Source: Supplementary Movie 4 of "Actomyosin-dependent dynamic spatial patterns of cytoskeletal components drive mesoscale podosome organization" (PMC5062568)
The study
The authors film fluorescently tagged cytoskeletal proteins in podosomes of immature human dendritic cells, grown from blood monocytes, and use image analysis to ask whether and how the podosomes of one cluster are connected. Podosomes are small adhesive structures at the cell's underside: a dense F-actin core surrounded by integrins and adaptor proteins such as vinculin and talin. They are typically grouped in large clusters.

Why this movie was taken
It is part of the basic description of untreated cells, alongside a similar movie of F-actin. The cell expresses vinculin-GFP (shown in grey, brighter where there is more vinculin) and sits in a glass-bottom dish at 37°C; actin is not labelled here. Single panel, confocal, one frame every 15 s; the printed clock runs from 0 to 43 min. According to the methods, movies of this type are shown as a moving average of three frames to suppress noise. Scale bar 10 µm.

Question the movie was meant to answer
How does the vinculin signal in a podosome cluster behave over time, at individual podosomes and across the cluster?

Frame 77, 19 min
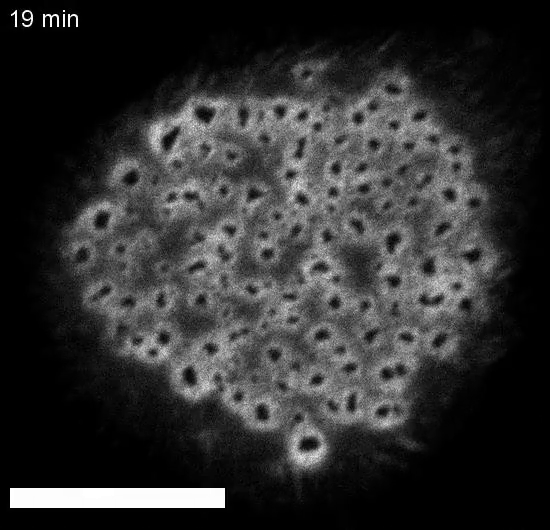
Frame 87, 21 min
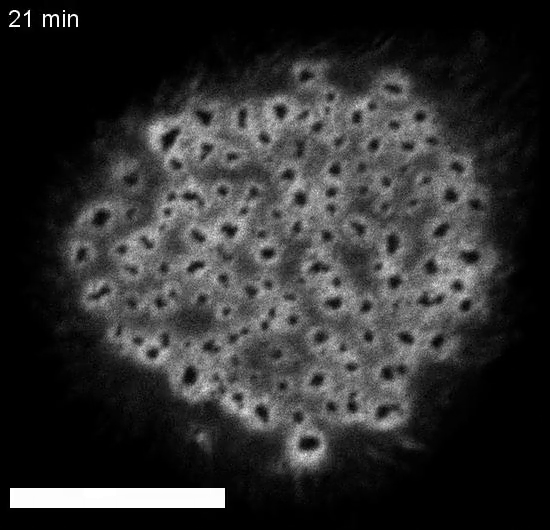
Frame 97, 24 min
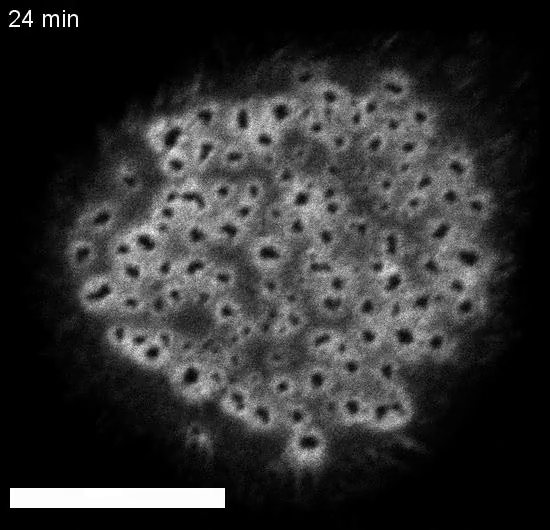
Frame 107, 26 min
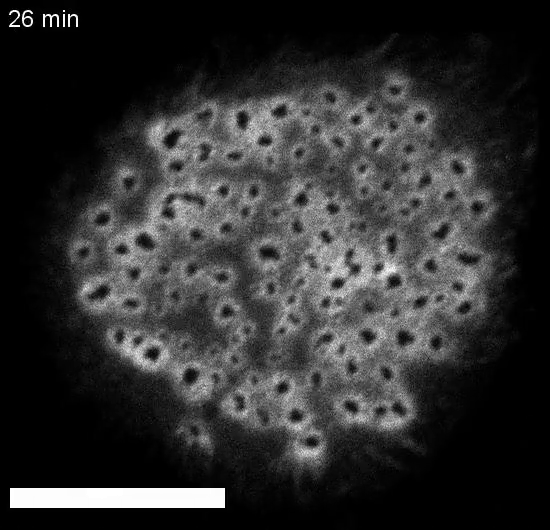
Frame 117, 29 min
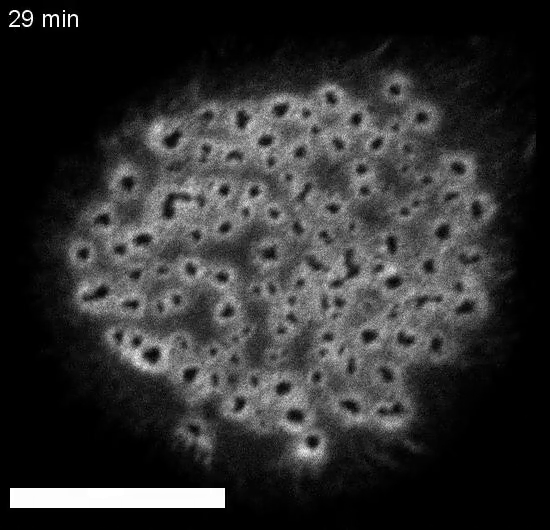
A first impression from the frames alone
The same site repeatedly builds an elongated, arc-shaped core, ending as an arc wrapped around vinculin. Seen: small cores lying in a row here (already by about frame 45) link into a curved core by about frames 74-89. The core becomes a long bar and then an L shape (frames 104-123), breaks up (frames 133-148), and forms an arc again (frames 158-173). At the end the vinculin-poor arc curves round a bright vinculin patch, the reverse of a normal core-inside-ring podosome. The notes treat each arc as a brief bridge, but recurrence at one place over about 25 min suggests a site-specific cause. Inference: this could be a local actin-nucleation template, a curved membrane or substrate feature, or an early rosette-like or linear actin structure. Whether actin fills the arc is unknown because actin is unlabelled.

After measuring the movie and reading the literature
Neighbouring podosome cores repeatedly join into an arc
At one place in one dendritic cell, about four small adhesion cores that stay almost still for half an hour or more join into a 2-µm arc or L shape, come apart and partly join again, which is most likely ordinary core merging in an unusually long chain.

Podosome cores appear here as dark holes in a vinculin carpet. At one interior site in this one cell, two cores lie side by side by frame 40 and two more appear below left and to the right. Between frames 85 and 113 they join into an arc up to 2.6 µm long. The left limb deepens and the arc becomes an L, which separates by about frames 134–151; a fainter arc returns at about 157–172. Mean intensity and frame differences show no jump and neighbouring cores stay sharp.

The emphasis needs correcting. The site does not repeatedly build a new core. One node is followed through all 173 frames, another over 1–118 and 133–173, a third over 32–155. What changes is the bridging between them. There are two long-arc episodes, so it recurs once, as a weaker, beaded row; a strict rule joins all four only at frames 114–115.

Is a site-specific cause needed? Actin and substrate were not imaged, so cause and content are untested. My first comparison, averaging all cores in the box, showed bridging at the general rate. A sharper one, on the named pairs only, goes partly the other way: 13% bridged against 5.5% expected from distance. But 8 of 185 same-sized boxes elsewhere show at least as large an excess, roughly what picking the most striking place would give. Chains of four or more are no commoner than independent bridging predicts, while chains of three or more are rarer. Ring-enclosed cores this long are exceptional in the movie: longest, or second longest of 33 sites, depending on averaging. So a local template is neither shown nor excluded.

The bright concave patch is real from about frame 104, reaching 1.2–1.4 times the outside, but at the 78th–92nd percentile of maxima around other cores. A shared ring of several cores is the simplest reading, inferred rather than seen.

No comparable arc was found in the other flat-glass vinculin movie measured. Movie 13 has touching actin cores with vinculin alongside, and scratched glass gives straight chains. The paper mentions splitting and merging, and its review file describes elongated cores fusing and splitting in scratches. The nearest paper, PMC6113363, shows paired cores within one vinculin ring joined by actin bundles, on flat and scratched glass.

I judge this a single longer, curved, time-resolved example of known podosome fusion and fission, about 70% likely. A small curved defect in the glass is the main rival.

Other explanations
1. Curved scratch, ridge or particle holding the cores in a row (about 15%). For: named pairs bridged about 2.4 times as often as distance predicts; cores stay nearly still; scratched glass gives linear, fusing cores. Against: glass nominally flat, arc short and curved; long-lived cores elsewhere also move only about 0.18 µm per 10 min; 8 of 185 other boxes match the excess. No transmitted-light image: untested.
2. Optical blending of separate cores with only a vinculin-poor gap between them (about 11% as sole cause; certainly contributes). For: residual minima between nodes at most times, strict four-node joining only at frames 114–115. Against: B–D nearly uniform over more than 1 µm at frames 97–104. Actin label missing: untested.
3. Rosette-like or linear actin structure, or membrane-curvature template (about 3%). For: arc with bright concavity. Against: no ring closure, spreading or collective movement. Untested by markers.
4. Focus, drift or display artefact (under 1%). Neighbouring cores stay round and sharp in the same frames.

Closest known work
Nearest: PMC6113363 (opened by passages). Same kind of cell; podosomes 'undergo continuous fission and fusion'; two actin cores in one continuous vinculin ring joined by zyxin-positive, vinculin-negative actin bundles, on flat and scratched glass. Left as new here: a live sequence, a curved chain of about four cores, and re-joining at the same place, in one instance, without an actin label.
PMC5062568, the source paper (opened): elongated, fusing and splitting cores on scratches; here curved and on unscratched glass.
PMC7140849 (opened by passages): theory in which nearby protrusions coalesce into one elongated protrusion and a ridge distorts actin rings; model only.
PMC10202956 (opened by passages): coupled podosome height oscillations; no core joining in those passages.
Not opened, listing only: PMC5765046 (rosette fission in transformed fibroblasts), PMC3921150 (vinculin rings made of straight strands in macrophages).

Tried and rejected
Broad-background segmentation was dominated by cluster edges and vinculin-poor gaps. Random-placement recurrence ignores core persistence; kept as weak evidence. The box-averaged bridging comparison diluted the four nodes with other minima, so my first statement that the site bridges at the general rate was too strong; the node-specific test with a bright-surround filter replaces it. 'Deep long' components ranked gaps first. The first test on movies 8 and 13 found nothing and had no positive control; the rerun finds the known arc with 3- and 10-frame averaging, while most movie-8 hits are gaps by eye. Movie 16 is coarsely sampled and was not measured.

